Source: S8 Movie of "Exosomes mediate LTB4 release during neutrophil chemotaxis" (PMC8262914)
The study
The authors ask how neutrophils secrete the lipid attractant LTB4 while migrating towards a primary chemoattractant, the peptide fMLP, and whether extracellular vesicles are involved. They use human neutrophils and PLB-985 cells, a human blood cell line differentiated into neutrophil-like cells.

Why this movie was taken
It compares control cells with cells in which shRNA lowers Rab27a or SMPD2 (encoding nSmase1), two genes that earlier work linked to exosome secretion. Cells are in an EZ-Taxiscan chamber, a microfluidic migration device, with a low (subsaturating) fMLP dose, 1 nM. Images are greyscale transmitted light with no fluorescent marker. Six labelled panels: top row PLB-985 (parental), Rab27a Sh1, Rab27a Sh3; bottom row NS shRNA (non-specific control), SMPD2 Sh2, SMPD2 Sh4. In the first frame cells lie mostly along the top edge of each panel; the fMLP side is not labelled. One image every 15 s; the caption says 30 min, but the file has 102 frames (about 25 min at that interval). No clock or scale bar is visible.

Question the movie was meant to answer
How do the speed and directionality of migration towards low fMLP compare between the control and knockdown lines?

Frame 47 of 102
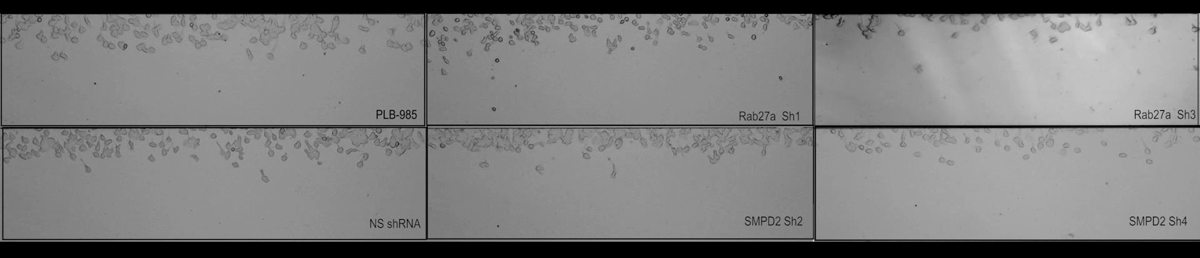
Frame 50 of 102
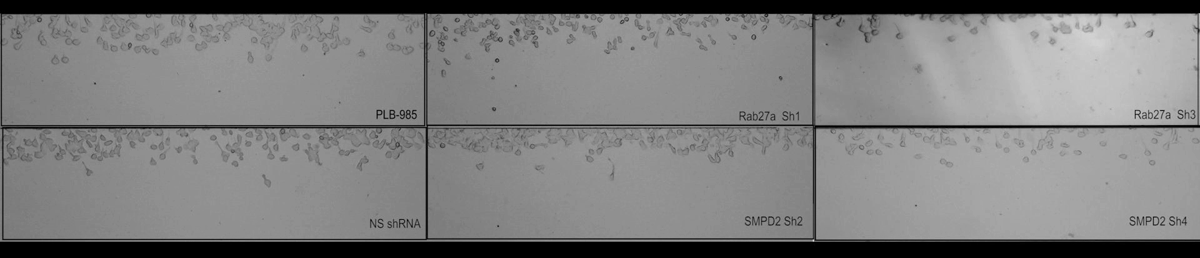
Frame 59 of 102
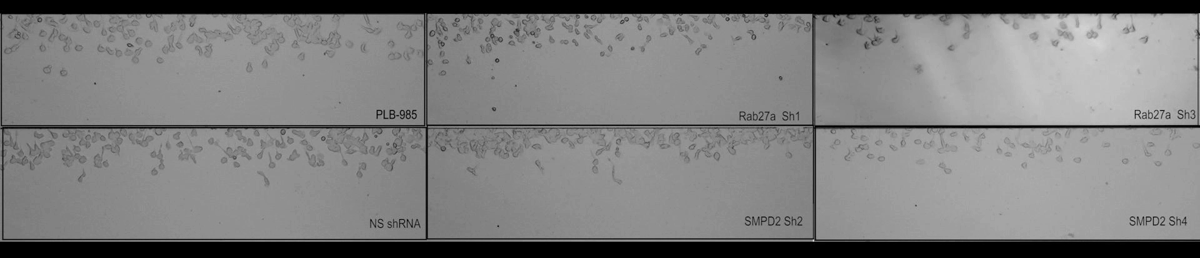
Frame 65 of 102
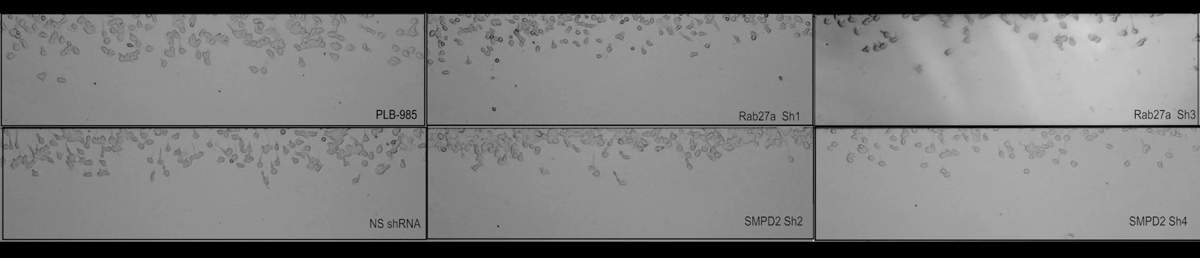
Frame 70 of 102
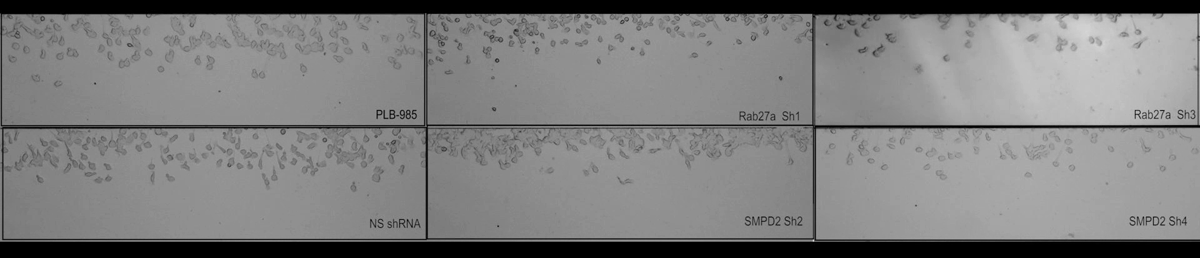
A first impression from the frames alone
SMPD2 Sh2 cells enter the channel in numbers but pile into a dense band instead of dispersing. Frames: Sh2 and NS shRNA cells both fill the edge by about frame 50. NS cells then thin out into the channel. Sh2 cells keep accumulating and form an almost continuous packed band by frames 80-102, with a few isolated, tailed cells well ahead of it. Tracks in the notes show path speed about a fifth below control but directionality of 0.33 against 0.5-0.6, so these cells crawl but do not keep a forward course. Established: LTB4 relay is expected to help orient cells at low fMLP. Inference: entry and dispersal may be separable steps, and nSmase1 loss mainly affects the second. Alternatives are cell-cell adhesion, contact inhibition inside the band, altered membrane ceramide, or local breakdown of fMLP by the crowd.

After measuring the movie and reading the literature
Packed cell band mostly fits reported steering loss
In the one low-dose chamber shown, neutrophil-like cells from one SMPD2 knockdown line enter the channel and keep crawling but stay packed near the start, advancing about as slowly as the poor steering already published in the paper predicts.

What could not be tested comes first. There is one Sh2 chamber at 1 nM, no rescue of nSmase1, and the second SMPD2 hairpin, Sh4, does not form the band at about half the load. Nothing here can be claimed for SMPD2 loss in general.

The band in that chamber is real. From frame 44 to 101 both NS and Sh2 cells keep entering, but the depth holding 90% of cell area grows from 26 to 53 px in NS and only 24 to 33 px in Sh2, while Sh2 cover rises to 0.80 and NS falls to 0.57. At the end 6.8% of Sh2 cell area lies beyond 36 px, against 33.6% in NS. Local load does not explain it: at matched load NS reaches 50 px and Sh2 32 px. The band is not jammed, since its texture changes about as fast as in NS.

The published values largely account for the slow front. Fig 4E gives Sh2 speed 6.6 and chemotaxis index 0.24, against 7.4 and 0.54 in NS, and plots the dense block of tracks. Speed times index predicts an advance of 0.40 relative to NS; the measured ratio is 0.29 (0.13-0.45). Rab27a Sh1 gives 0.26 predicted and 0.31 measured, so a slow front is not special to nSmase1.

Several measurements do not fit neatly. Sh4 advances faster than predicted and PLB slower, both near the edge of their intervals. At matched load Sh2 is more compact than Rab27a Sh1, although Sh1 has the lower published index. Forward flow next to the edge is the same in Sh2 and NS. At 1 uM Sh2 lags more than its published values predict. Of six isolated Sh2 tracks, three steer like controls; the low mean of 0.17 rests on the other three. These leave room for something beyond steering, and I have lowered my confidence to about 65%.

The best candidate is side-by-side adhesion. At 1 uM Sh2 forms a smooth contiguous front (SD 1.3-1.8 px against 2.0-3.3 in NS). Sh4 lacks it and early NS fronts come close, so it is only a lead. NS and PLB also form dense early bands there, so density alone is not diagnostic.

GW4869-treated neutrophils under agarose are also held back, 136 against 307 px, in different cells and a different assay.

Conclusion: observation confirmed in one chamber; separation of entry from dispersal is fair but mostly restates the paper's near-normal speed with poor direction. LTB4 relay as cause is the authors' inference, untested in this movie.

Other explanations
1. Cell-cell adhesion or flattening in Sh2, on top of poor steering. About 20% as main cause. For: connected mass is largest in Sh2; Sh2 packs more than Rab27a Sh1 at matched load; in S9 Sh2 makes a smooth front, SD 1.3-1.8 px over 7 frames v 2.0-3.3 px in NS over 6; half the isolated cells steer normally. Against: band texture turns over; Sh4 shows no such front; early NS fronts (2.0-2.2 px) come close; isolated cell area 112 px is like PLB, 108. No adhesion test between cells exists.
2. Clone or hairpin difference unrelated to nSmase1. About 8%. For: Sh4 (equally good knockdown by blot) does not band. Against: Rab27a Sh1 has a slow front, and GW4869 cells are held back.
3. Density alone. About 5%. For: NS and PLB bands in S9 are as dense (peak cover 0.98-0.99). Against: at matched load in S8, NS d90 is 50, Sh2 32.
4. Firmer substrate attachment or local breakdown of fMLP. About 2% together. Against: fibronectin adhesion of Sh2 is about 75% of control (different surface); NS and PLB carry as many cells and advance. Breakdown not directly tested.

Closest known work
Nearest: PMC8262914 (source, opened in passages). Same cells, assay and movie; reports low CI with unchanged speed and plots the tracks. Left over: the packing measurement, and the Sh2-only smooth front in S9.
PMC8262912 (opened): retraction notice of the 2016 version; lists problems in Figs 1-3, not the migration movies.
PMC4704783 (2016 version): tried, not available.
PMC12922757 (opened, passages): nSmase, nuclear-envelope budding and LTB4; no SMPD2 band in the passages read.
PMC4221698 (opened, passages): Rab27 loss impairs transwell chemotaxis, delayed uropod release; different gene and assay.
PMC9630475 (opened, passages): same device; speed and direction both fall through uropod retraction failure.

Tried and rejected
First texture mask saturated in the band, and shading spoiled Rab27a Sh3; replaced by a tighter mask without that panel. Cells inside the band could not be tracked singly; flow and texture were used instead. My earlier statement that isolated Sh2 cells steer badly was too strong: 3 of 6 do not. Eight searches found no paper on a packed band after SMPD2 loss.

